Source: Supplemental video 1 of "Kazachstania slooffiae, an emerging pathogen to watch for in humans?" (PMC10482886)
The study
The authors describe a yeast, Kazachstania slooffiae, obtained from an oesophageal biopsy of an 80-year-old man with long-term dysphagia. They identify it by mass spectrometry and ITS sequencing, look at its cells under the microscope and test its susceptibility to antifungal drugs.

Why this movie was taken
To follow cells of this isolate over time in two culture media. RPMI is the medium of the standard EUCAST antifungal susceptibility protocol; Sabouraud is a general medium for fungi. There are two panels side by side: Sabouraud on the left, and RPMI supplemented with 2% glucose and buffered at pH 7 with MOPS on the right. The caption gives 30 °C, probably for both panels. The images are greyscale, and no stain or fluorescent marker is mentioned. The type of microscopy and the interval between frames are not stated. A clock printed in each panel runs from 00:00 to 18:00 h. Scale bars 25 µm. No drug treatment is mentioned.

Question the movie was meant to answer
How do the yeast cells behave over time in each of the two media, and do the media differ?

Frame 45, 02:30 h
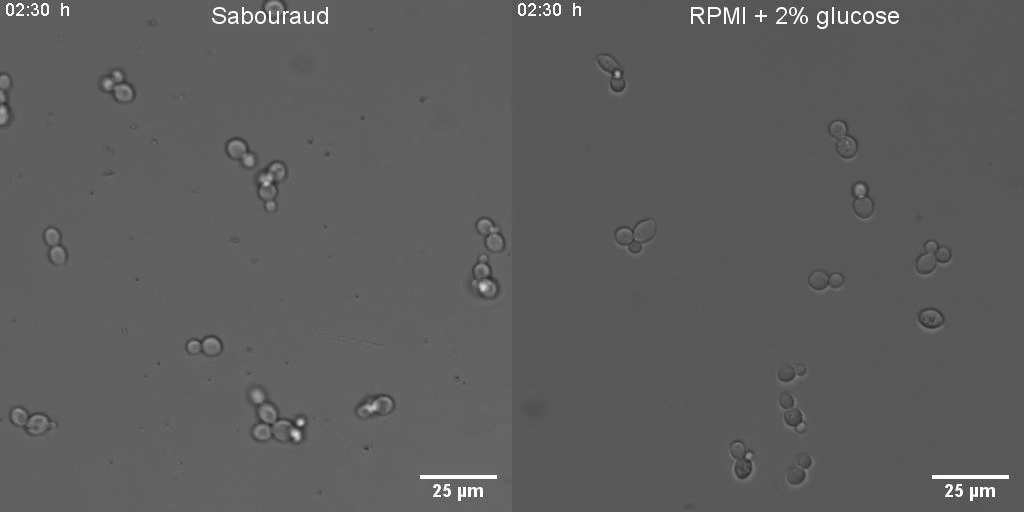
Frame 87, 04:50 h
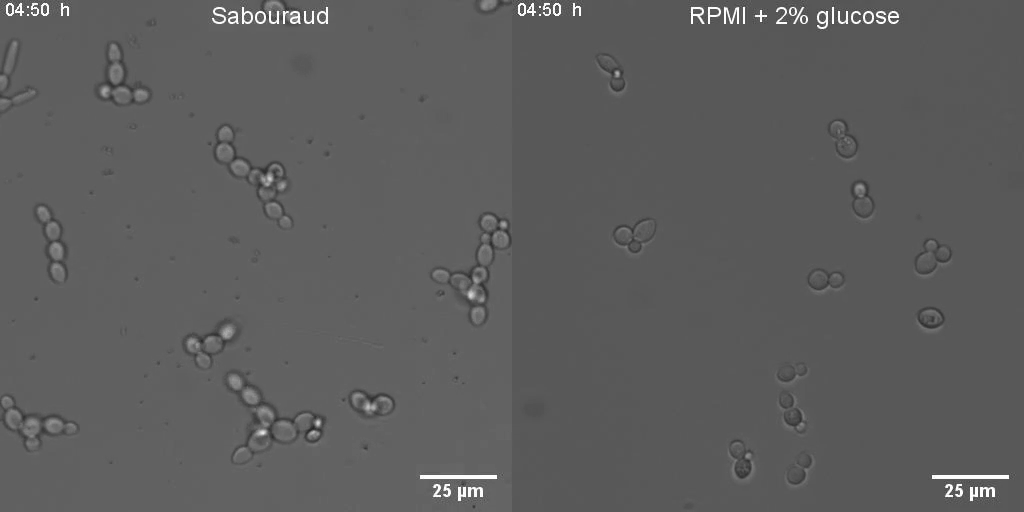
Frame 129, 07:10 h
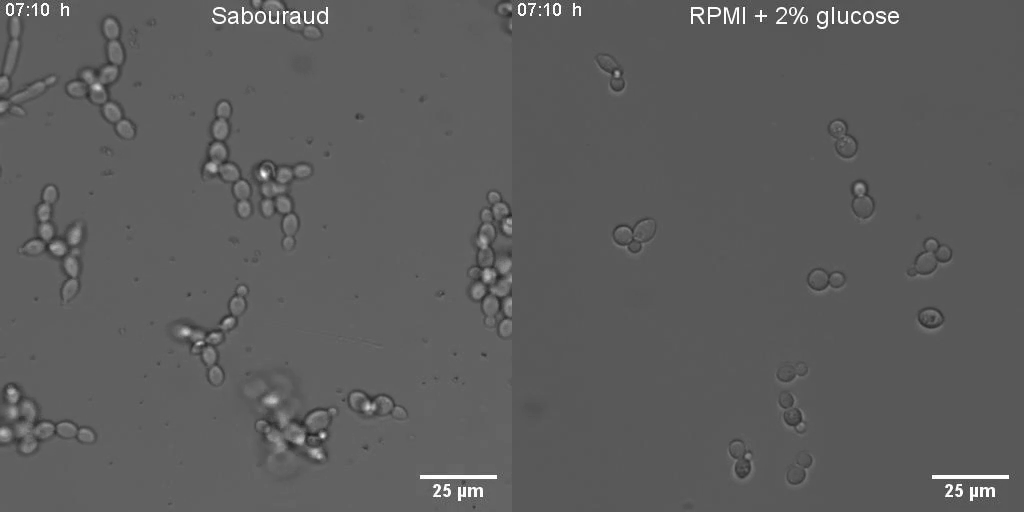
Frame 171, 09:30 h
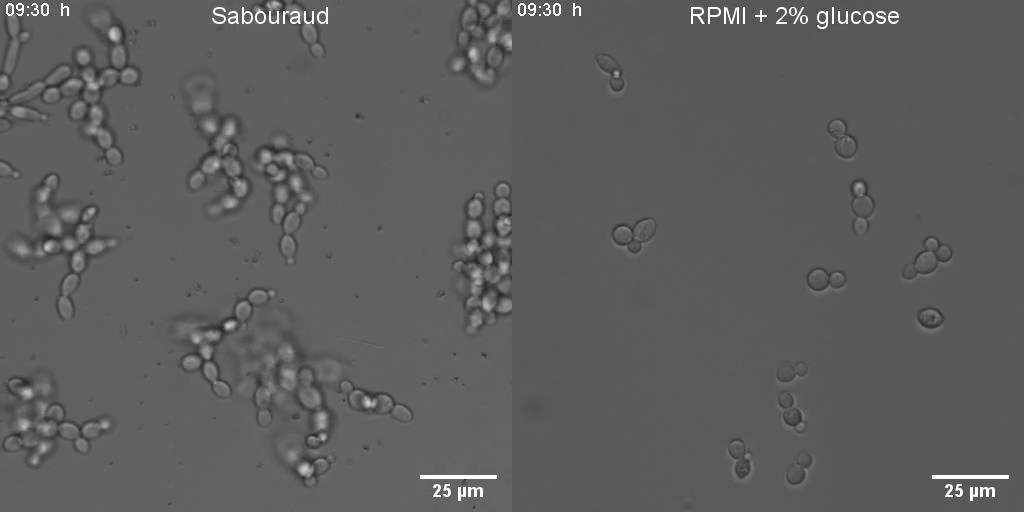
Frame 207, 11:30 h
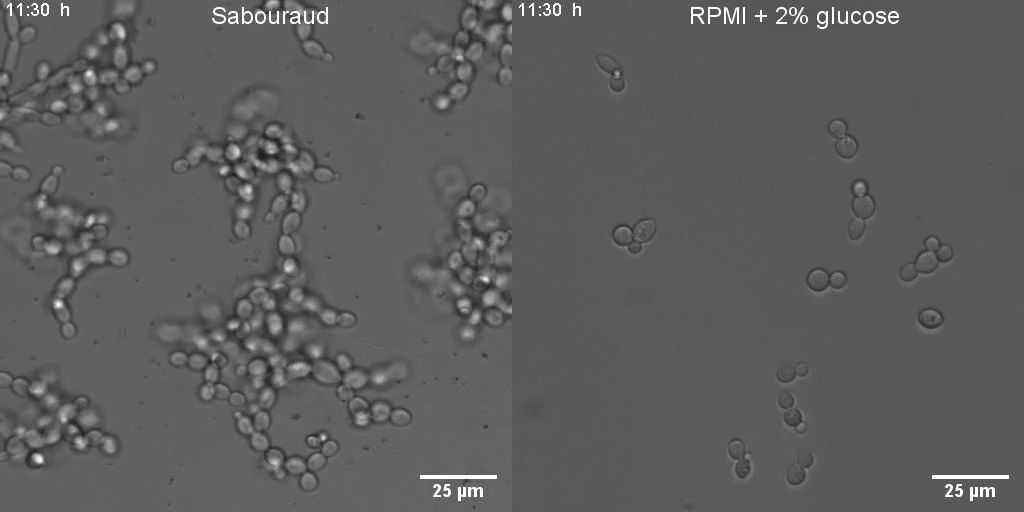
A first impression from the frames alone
An unbudded RPMI cell about doubles in volume and rounds up without ever budding. Seen: the notes' measurements go from about 6.1 x 5.5 to 7.4 x 7.1 µm. That is about a twofold volume change if the cell is spheroidal, and its shape becomes nearly round. It ends larger than many Sabouraud cells that bud. Inference: reaching a size threshold is not enough here. Either commitment or bud-site polarisation is blocked while isotropic growth continues, or the cell is swelling through its vacuole rather than making biomass. Earlier notes reported growth without separating these explanations.

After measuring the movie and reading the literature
Stalled yeast pair doubles in size without budding
In a medium where this yeast is reported not to grow, one cell and the smaller cell attached to it both roughly doubled in volume over 18 hours with no visible new bud, but the larger cell only reached the size at which two neighbours budded late in the movie, and it may already have been carrying an unfinished bud.

The first reader saw an RPMI cell double its volume, become round and never bud, and inferred that size is not enough for budding there. What cannot be tested comes first: the movie has no marker for nuclei, bud necks, vacuoles or dry mass, so cycle stage and cause stay open.

The growth is real. Fits give 6.0 x 5.5 µm at the start and 7.3 x 7.2 µm at the end, a 1.9-2.6-fold rise in volume over three edge definitions. The distance to the attached partner's centre grew 1.22-fold, which cubed is 1.8. An inert-looking cell rose 9-16%, so settling or focus adds a little. Growth almost stopped after 14 h. No new bud is visible, while the same display shows buds on two neighbours. Nor is the cell special: 7 of 9 measured RPMI cells grew at least 1.4-fold, 5 of those 7 without a new bud.

'Unbudded' is the weak word. A smaller cell is attached from frame 1 and also doubles, at 0.41-0.49 of the larger one's volume throughout. In both RPMI cells that budded, the bud levelled off near half the mother's volume and the mother kept enlarging. The pair could be like them, or already divided: Sabouraud mothers budded again with daughters at about 0.6-0.8 of their size (3 of 3), which is not far away.

The size argument does not hold firmly either way. The cell exceeded 2 of 3 Sabouraud first-budding volumes by every edge and the third by two edges. It reached its RPMI neighbours' budding volumes late, if at all: it ends at 200 µm3 against 185 and 211 by the dark rim, 278 against 254 and 282 by the outer edge. Slow growth may thus explain its lack of a bud. Against this, two larger RPMI cells, at 229 and 267 µm3, also made none. A block before budding, or swelling by water, therefore remains possible.

The paper says only that the isolate did not grow in RPMI, citing this movie; Figs 3 and 4 show nothing of it. That is fair for proliferation, but not for single cells. Enlargement that levels off during arrest is known in baker's yeast (PMC10130656; compare). What is left is a new case of a known kind, from one field. Nuclear and bud-neck stains, dry mass and transfer to Sabouraud would decide.

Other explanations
1. Already divided pair in G1, with Start or bud-site polarisation blocked while growth continues (first reader's main reading): 25%. For: L passes 2 of 3 Sabouraud budding volumes; two larger RPMI cells also lack new buds; blocked S. cerevisiae grows isotropically. Against: 2 neighbours bud in the same well at sizes L reaches only late. Untested: any cycle or polarity marker.
2. Swelling by water or vacuole rather than biomass: 20%. For: 24 µm3/h in the first 1.5 h, partly shared by other cells. Weakly against: no large vacuole seen, interior grey level steady, neighbours that enlarge alike build buds. Untested: dry mass.
3. Focus, tilt or settling for the whole effect: under 5%; probably some of the first 1.5 h (inert cell +9-16%, centre distance x1.22).
4. Hidden bud under L: under 5%; no z-stack.

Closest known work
Nearest opened: PMC10130656 (passages): S. cerevisiae arrested in G1, metaphase or anaphase gains volume and then plateaus; slow gain under rapamycin; stationary cells shrink. Same growth-then-plateau; differs in species, arrests by mutation, pheromone or drug, population means.
PMC6303054 (passages): bud initiation blocked by optogenetics, isotropic growth more than tenfold; ours is about twofold, unengineered, stage unknown.
PMC3658268 (passages): low zinc, mothers divide while daughters arrest in G1; similar uneven division, no size doubling in what I read.
PMC7922399 (passages): K. slooffiae in YPD and SDB; no single-cell RPMI result there. PMC12015476 (passages): susceptibility testing hard because of poor growth.
Abstract only: PMC3561091 (starvation delays G2/M), PMC11537104 (C. albicans growth in RPMI depends on trace Mn in MOPS).
Left as new: only that this isolate shows such enlargement in RPMI.

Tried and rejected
Dropped: 'RPMI cells bud at larger volumes than Sabouraud cells'. It holds with the dark rim (185, 211 versus 135, 155, 178) but the outer edge overlaps (254, 282 versus 222, 247, 276), the two panels differ in focus, and there are 2 and 3 events.
Dropped: 'mothers enlarge while budded only in RPMI'; Sabouraud A, B and D also gained (172-183, 133-157, 157-179).
Narrowed: 'L never reached P1's budding size'; true for dark and inner edges, a tie (278 versus 282) for the outer.
Rejected: focus as the whole cause; edge choice as the cause (all three edges give x1.9-2.6); L being unusual (P1 x2.16).
Weak measurements: aspect dips to about 1.0 in frames 7-10; P2-bud fits at frames 229 and 253 are poor. A check gave nothing and a check failed; neither is used.

